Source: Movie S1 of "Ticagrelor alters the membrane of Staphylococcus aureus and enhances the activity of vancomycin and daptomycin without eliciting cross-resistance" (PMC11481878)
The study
Ticagrelor, a heart-patient drug, was already known to inhibit Gram-positive bacteria in vitro. The authors ask how it acts, using the rod-shaped model species Bacillus subtilis and Staphylococcus aureus, with stress reporters, membrane dyes, microscopy and resistant clones.

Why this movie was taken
It is the vehicle control (1% DMSO, no drug) of a three-movie set; the companion movies show B. subtilis with 20 µg/mL ticagrelor and with 10 µg/mL nisin, a pore-forming reference compound. SYTOX Green (green) is a membrane-impermeant dye that reports whether the membrane barrier is breached. FM 4-64 (red) stains the membrane to illustrate cell shape. Single panel, overlaid on a grey image that looks like phase contrast (not stated). Clock in hours at top left: the frames run from 0.0 to 1.0 h, although the legend says 0 to 0.6 h. About 11 distinct images, so roughly one per 0.1 h if evenly spaced. Scale bar 5 µm.

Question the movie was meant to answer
In cells given only vehicle, is there any SYTOX Green uptake during the recording, and if so when and in which cells?

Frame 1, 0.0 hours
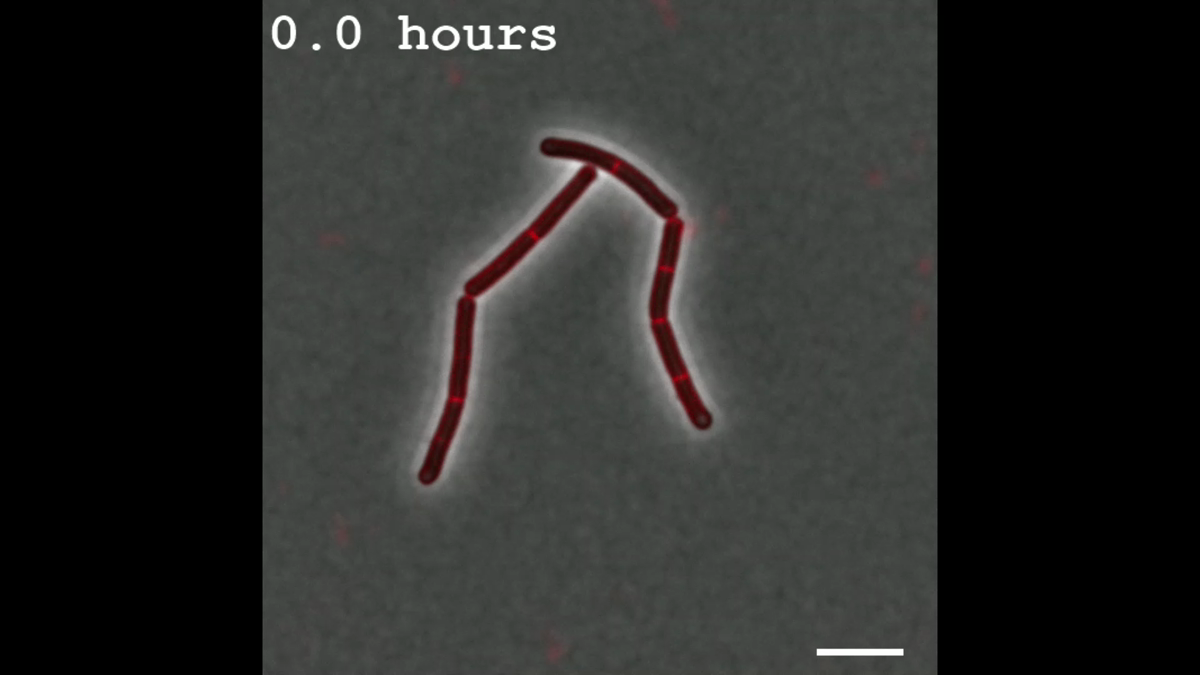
These are *Bacillus subtilis* cells growing as chains: each rod elongates by inserting new wall along its sides, then builds a septum at mid-cell, and sisters stay joined until autolysins cut the shared wall. The cytoplasmic membrane encloses each cell and holds the ion gradients that power it. An intact membrane also excludes SYTOX Green, which becomes strongly fluorescent only if it gets in and binds DNA. This vehicle control therefore asks whether 1% DMSO, the dyes and imaging by themselves breach that barrier, the baseline for judging ticagrelor and nisin.

At the start the barrier is holding in every cell. No compartment shows SYTOX signal, and all are uniformly phase-dark, as expected of cells that have kept their dense cytoplasm. FM 4-64 outlines smooth, even membranes, with no large patches that would suggest disturbed lipid organization, and is brighter at septa, where two membranes lie back to back. Two chains are present, and their cells are at different stages: one stretch holds four short compartments of about 3 µm, probably recently divided, while the others are nearer 5 µm. Constricted, angled junctions mark sisters already separating. Faint mid-cell bands in the lower left pair may be new septa starting. Growth itself cannot be judged from one frame.

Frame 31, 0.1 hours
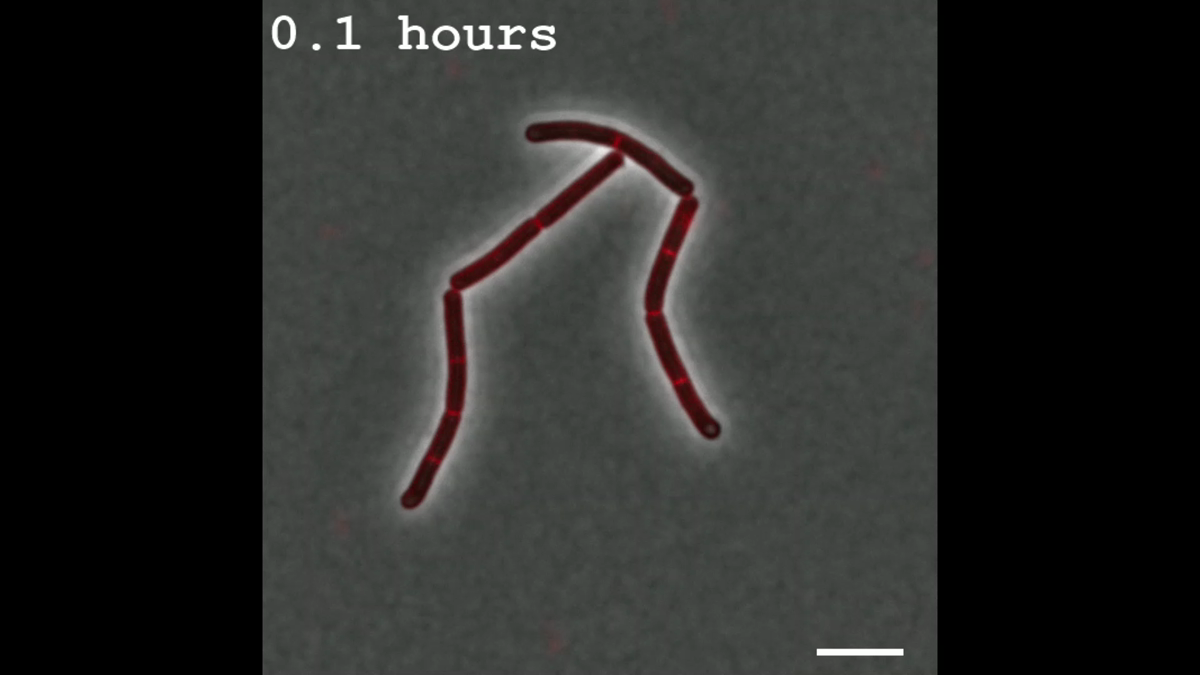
The cells are growing and dividing with their membrane barrier intact. Both chains have lengthened by roughly a fifth in about 0.1 h with no obvious change in width, as expected if new wall is being inserted along the cell sides. The rounded clock allows only a rough doubling time, near 25 minutes, but that is fast growth, so vehicle, dyes and light are not visibly holding the cells back. As the chains extend, they push their ends outward and bend at existing joints, and the left chain's upper tip slides along its neighbour.

The suspected septa in the lower left pair now look real: FM 4-64 marks a distinct mid-cell band in each cell, probably membrane drawn inward as FtsZ-guided wall synthesis closes the ring.

No cell shows SYTOX signal, and all stay phase-dark. A diffuse FM 4-64 patch in the right chain's uppermost short cell lies near earlier extracellular signal, so it may be stuck dye rather than reorganized membrane.

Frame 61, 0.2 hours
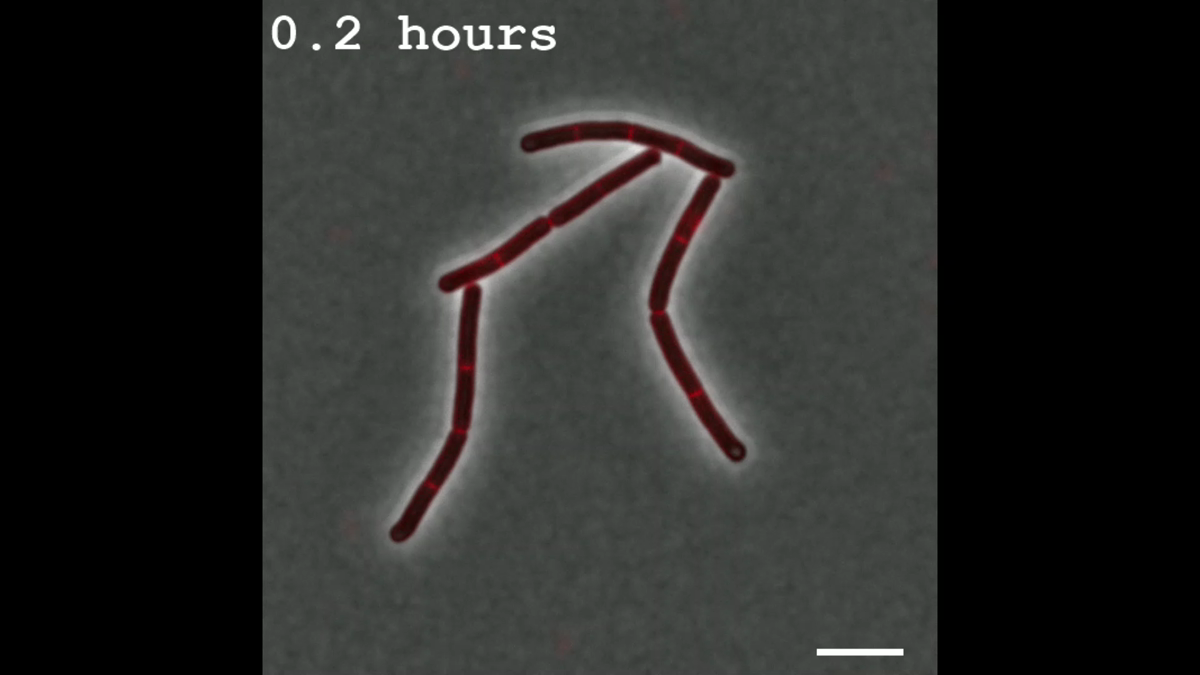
The longer cells are now dividing while the chains break into shorter groups. Bright FM 4-64 bands mark new septa near mid-cell in both uppermost right-hand cells and in one long left-hand cell, and its neighbour shows a fainter band that may be an earlier stage. All four had lengthened past about 6 µm, fitting division tied to cell size. The short compartments lengthen without new septa, so cells at different stages share one growth programme.

Growth again adds roughly a fifth in length, with no obvious change in width. At the two sharpest joints, poles that met end to end have slid past each other, so autolysins have probably cut the shared wall while elongation pushes the sisters apart. Their rounded poles stay SYTOX-negative and phase-dark: neither septation nor separation opens the barrier.

The FM 4-64 patch barely moves while its cell slides past, strengthening the stuck-dye reading.

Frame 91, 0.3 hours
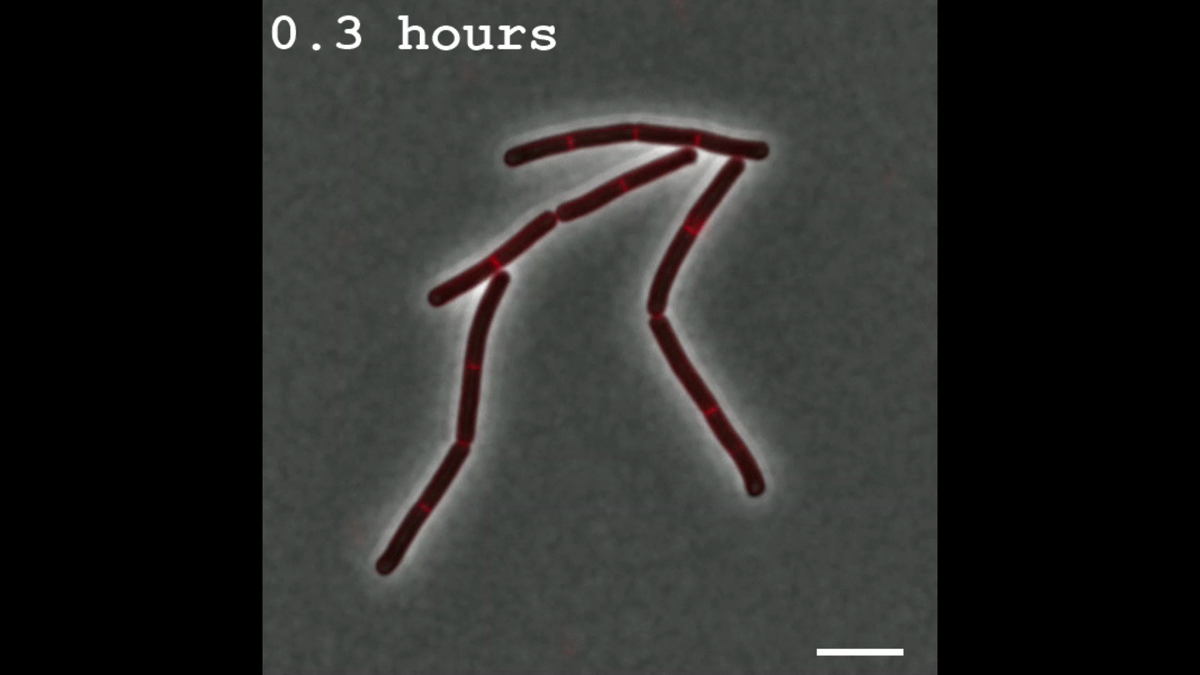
The cells keep growing exponentially while the latest round of division finishes. Each segment between separated poles again gains about a fifth in length at steady width, and this third similar step suggests that neither dyes nor light are slowing wall synthesis. The faint mid-cell band in the long upper left cell is now a distinct FM 4-64 line, confirming an earlier-stage septum, probably reached by inward membrane and wall growth within about 0.1 h. The four daughters made at 0.2 h along the right chain's top are nearly 4 µm long and, as expected of newborn cells, have no septa. The four compartments that were short at the start, farther down that chain, now measure about 5–6.5 µm; only the terminal one shows a faint mid-cell band, probably a septum beginning.

On the left, the sisters joined at 0.2 h beyond that dividing cell now show rounded, offset poles with a gap, so autolysins have probably cut their shared wall. Other free poles slide along neighbours as elongation pushes them.

SYTOX Green still enters no cell, even at newly freed poles. The FM 4-64 patch stays nearly fixed while a septum slides up to it, as expected of stuck dye.

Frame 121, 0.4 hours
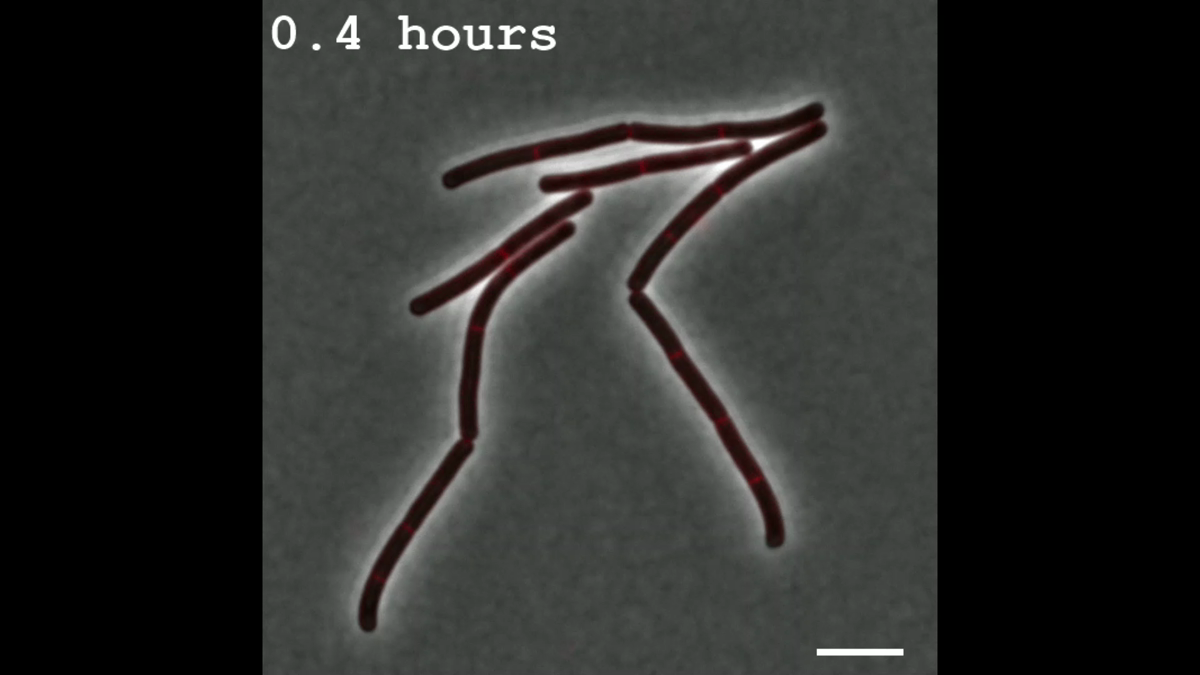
The cells keep growing in step while a new round of septation spreads and the chains loosen further. Every segment gains about 45% in length, roughly two of the earlier steps. Because all lineages share the jump and the clock is rounded, the true interval was probably nearer 0.2 h; a sudden acceleration to a roughly 10-minute doubling is implausible. The ticagrelor companion's clock reads 0.3 h on two successive images, so one such image may be missing here.

FM 4-64 marks about five new septa: two in the lower left chain and three in the right chain. Those three divide compartments that were short at the start, both cells at the lower end and the one above the bend, now about 8–9 µm long; the fourth, at 7 µm, has no septum yet. The four daughters born at 0.2 h along the top reach about 5.5 µm without septa, also in keeping with size-linked division. Their central junction is now notched and bent, so wall cutting there may be starting. Older freed poles slide past each other into side-by-side packing.

SYTOX Green stays out of every cell. FM 4-64 keeps dimming, perhaps diluted by membrane growth or bleached, and the diffuse patch is left at the cell's edge, confirming stuck dye.

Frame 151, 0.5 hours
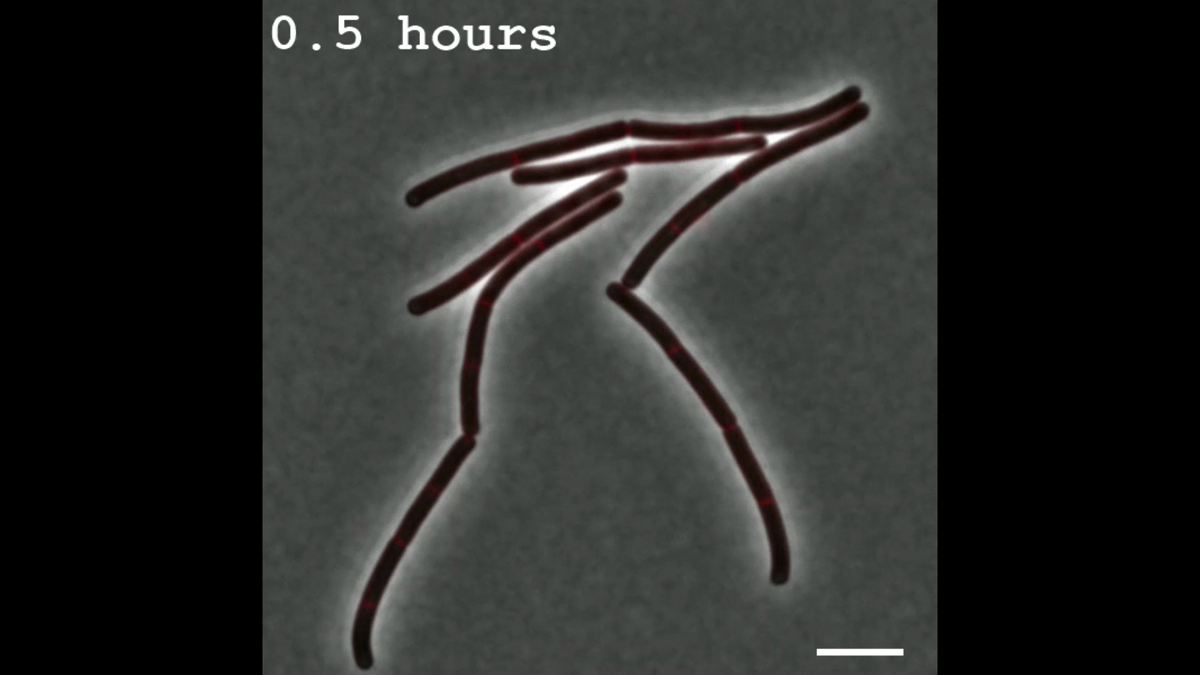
The cells keep growing and dividing with the membrane barrier intact. Every segment gains about a fifth in length at unchanged width, so the larger previous step looks like a missing time point rather than a burst of wall synthesis.

FM 4-64 now marks clear new mid-cell septa in two left-hand cells, one just above the sharp joint and one just below it. The one below completes a row of four compartments, each about 3.5–4 µm. In the upper group, the four daughters born at 0.2 h have reached about 6.5–7 µm, and at least one shows a faint mid-cell band, probably the start of the septum expected at this size. The cell at the right chain's upper end, the last undivided compartment of the four that began short, is over 8 µm. It shows only a faint pair of FM 4-64 dots at opposite edges of mid-cell, probably the rim of a septum just growing inward, so it divides later and longer than some cells did at 0.2 h: length alone does not fix the timing.

At the right chain's bend, the facing poles slide past each other, fitting a cut shared wall, while its lower arm notches at an older septum.

SYTOX Green enters no cell, including those dividing or separating.

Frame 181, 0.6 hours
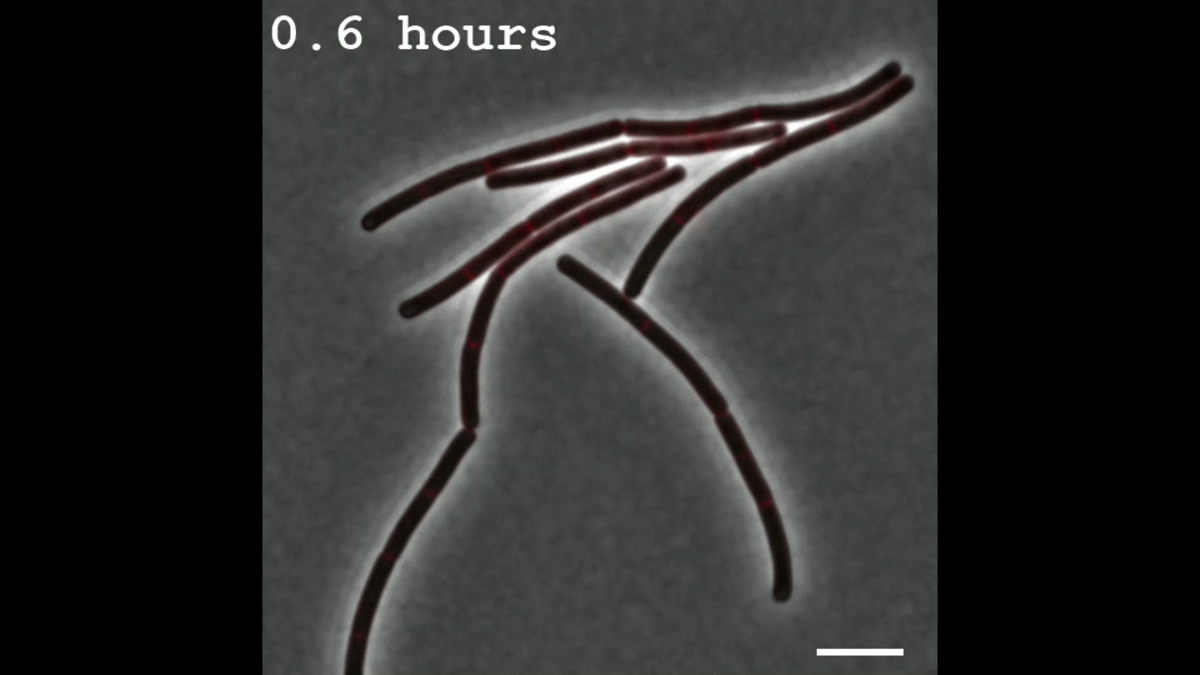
The four daughters born at 0.2 h along the upper row are now dividing in their turn. They started near 3 µm and have reached about 8 µm, and FM 4-64 marks mid-cell bands in three of them, faint in two; the outermost at the right has no clear band. Roughly one doubling-and-a-third of growth between rounds fits division tied to growth, as in the adder behaviour reported for B. subtilis, where cells divide after adding a roughly constant length (PMC6813450). The over-8-µm cell at the right chain's upper end now has a complete-looking septum where paired dots lay before. Neighbouring cells below also gain septa.

Measurable cells again gain nearly a fifth in length. This elongation drives the cut right-hand chain apart: the lower arm's free pole slides about 3 µm farther past its former partner, whose pole now abuts its flank. The lower left chain has outgrown the field.

One cell in the crowded middle row looks paler and more diffusely FM 4-64-stained. Because it keeps elongating, forms a septum and excludes SYTOX Green, tilt or neighbours' halos are likelier than leakage. No visible cell takes up SYTOX.

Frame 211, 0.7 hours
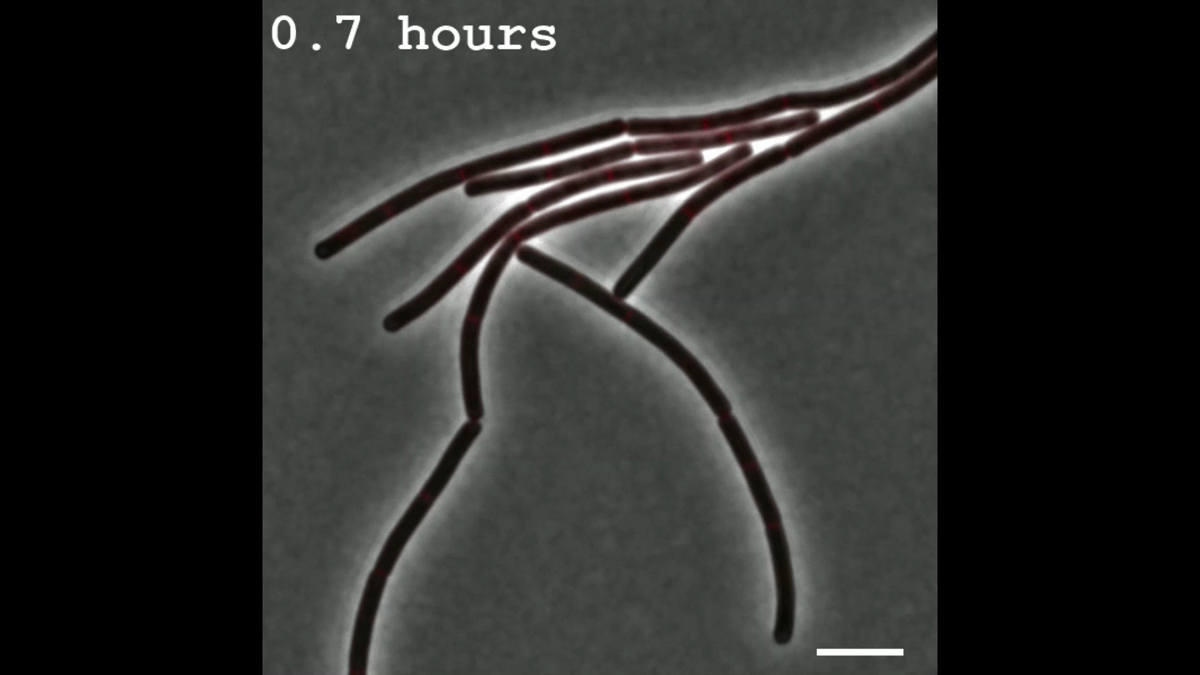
The cells keep elongating at the same pace, each measurable compartment gaining nearly a fifth at steady width, so growth shows no sign of slowing although these now-crowded chains meet one another. With sisters still joined, new length pushes whole chains: the uppermost chain and its neighbour extend beyond the field, while a free pole from the left-hand group advances about 4 µm and slides against the right chain's upper arm. The right chain's lower arm drives its free pole up to the bend in the left chain. The slender rods probably curve because wall growth is pushing against contacts.

The outermost of the upper row's four daughter cells now shows an FM 4-64 band, so all four cells born at 0.2 h have reached septation. A band also sharpens in a middle-row cell, and two new ones appear in the right chain's lower arm, one behind its free pole and one farther along, so division continues in uncrowded cells too. An older junction in the right chain's upper arm is now notched, probably as autolysins cut it.

The paler cell gains length like its neighbours and excludes SYTOX Green, further weakening the leakage reading. No visible cell takes up the dye.

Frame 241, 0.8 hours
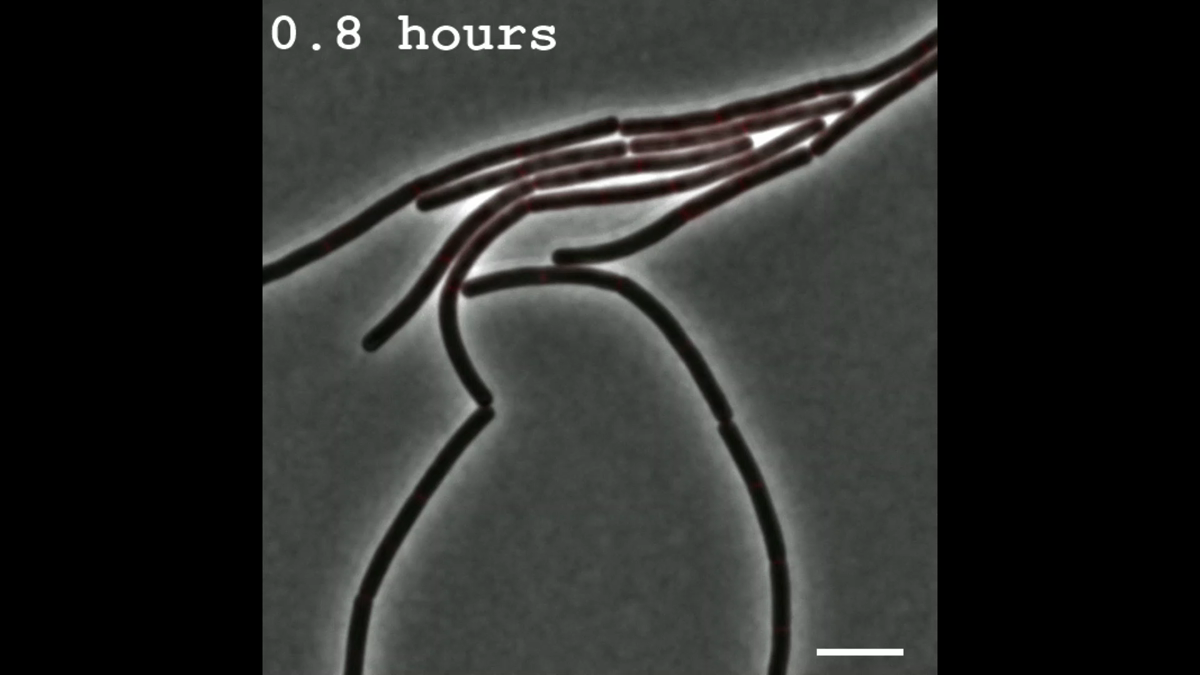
The cells keep elongating, and where chains block one another that growth now turns into bending and sliding. Measurable cells gain roughly a fifth to a quarter at steady width, so wall synthesis continues under these contacts. The right chain's lower arm arches as its free pole pushes along the left chain. The upper arm's terminal cell, which had abutted the lower arm end-on, curves and slides about 4 µm to lie alongside it. The left chain bows and folds more sharply at its lower joint, probably a hinge because autolysins have partly or fully cut the shared wall.

Older junctions in the packed middle rows and the right chain's upper arm are more notched or offset, fitting continued separation. A faint FM 4-64 band in a middle-row cell of about 8 µm may be a new septum.

The pale, mottled look now extends to several tightly packed cells while isolated ones stay dark, favouring halo overlap over leakage. Even sharply bent cells exclude SYTOX Green.

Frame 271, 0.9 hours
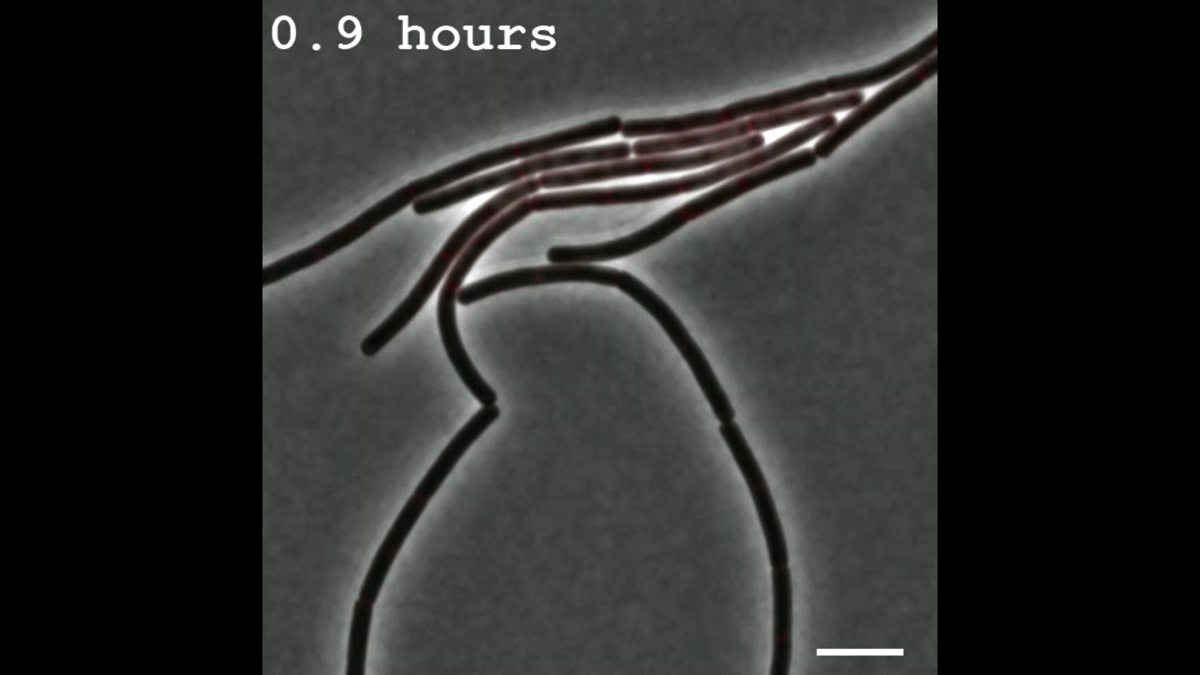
The cells elongated only slightly over this step, by about 2–3% at steady width, against roughly a fifth or more in earlier ones. Crowding is an unlikely cause: isolated cells in the lower chains show the same small gain as those in the packed rows. At the previous pace such a gain takes less than a minute. Either this image was therefore taken much sooner after the last than the clock suggests, or all the cells slowed abruptly, as oxygen shortage, nutrient depletion or light damage could cause. Septa and joints also barely advance, but either explanation predicts that. Up to 0.8 h, steady growth of about a fifth per 5 minutes had fitted every clock reading, which leans slightly toward a real slowdown.

The remaining motion continues the same pushing: free poles slide about half a micrometre, and the arched arm's pole creeps along the left chain's flank. No clear new FM 4-64 septum appears.

SYTOX Green still enters no cell, and none turns phase-pale or lyses on its own outside the packed rows, so even a real slowdown would not have involved an opened membrane barrier.

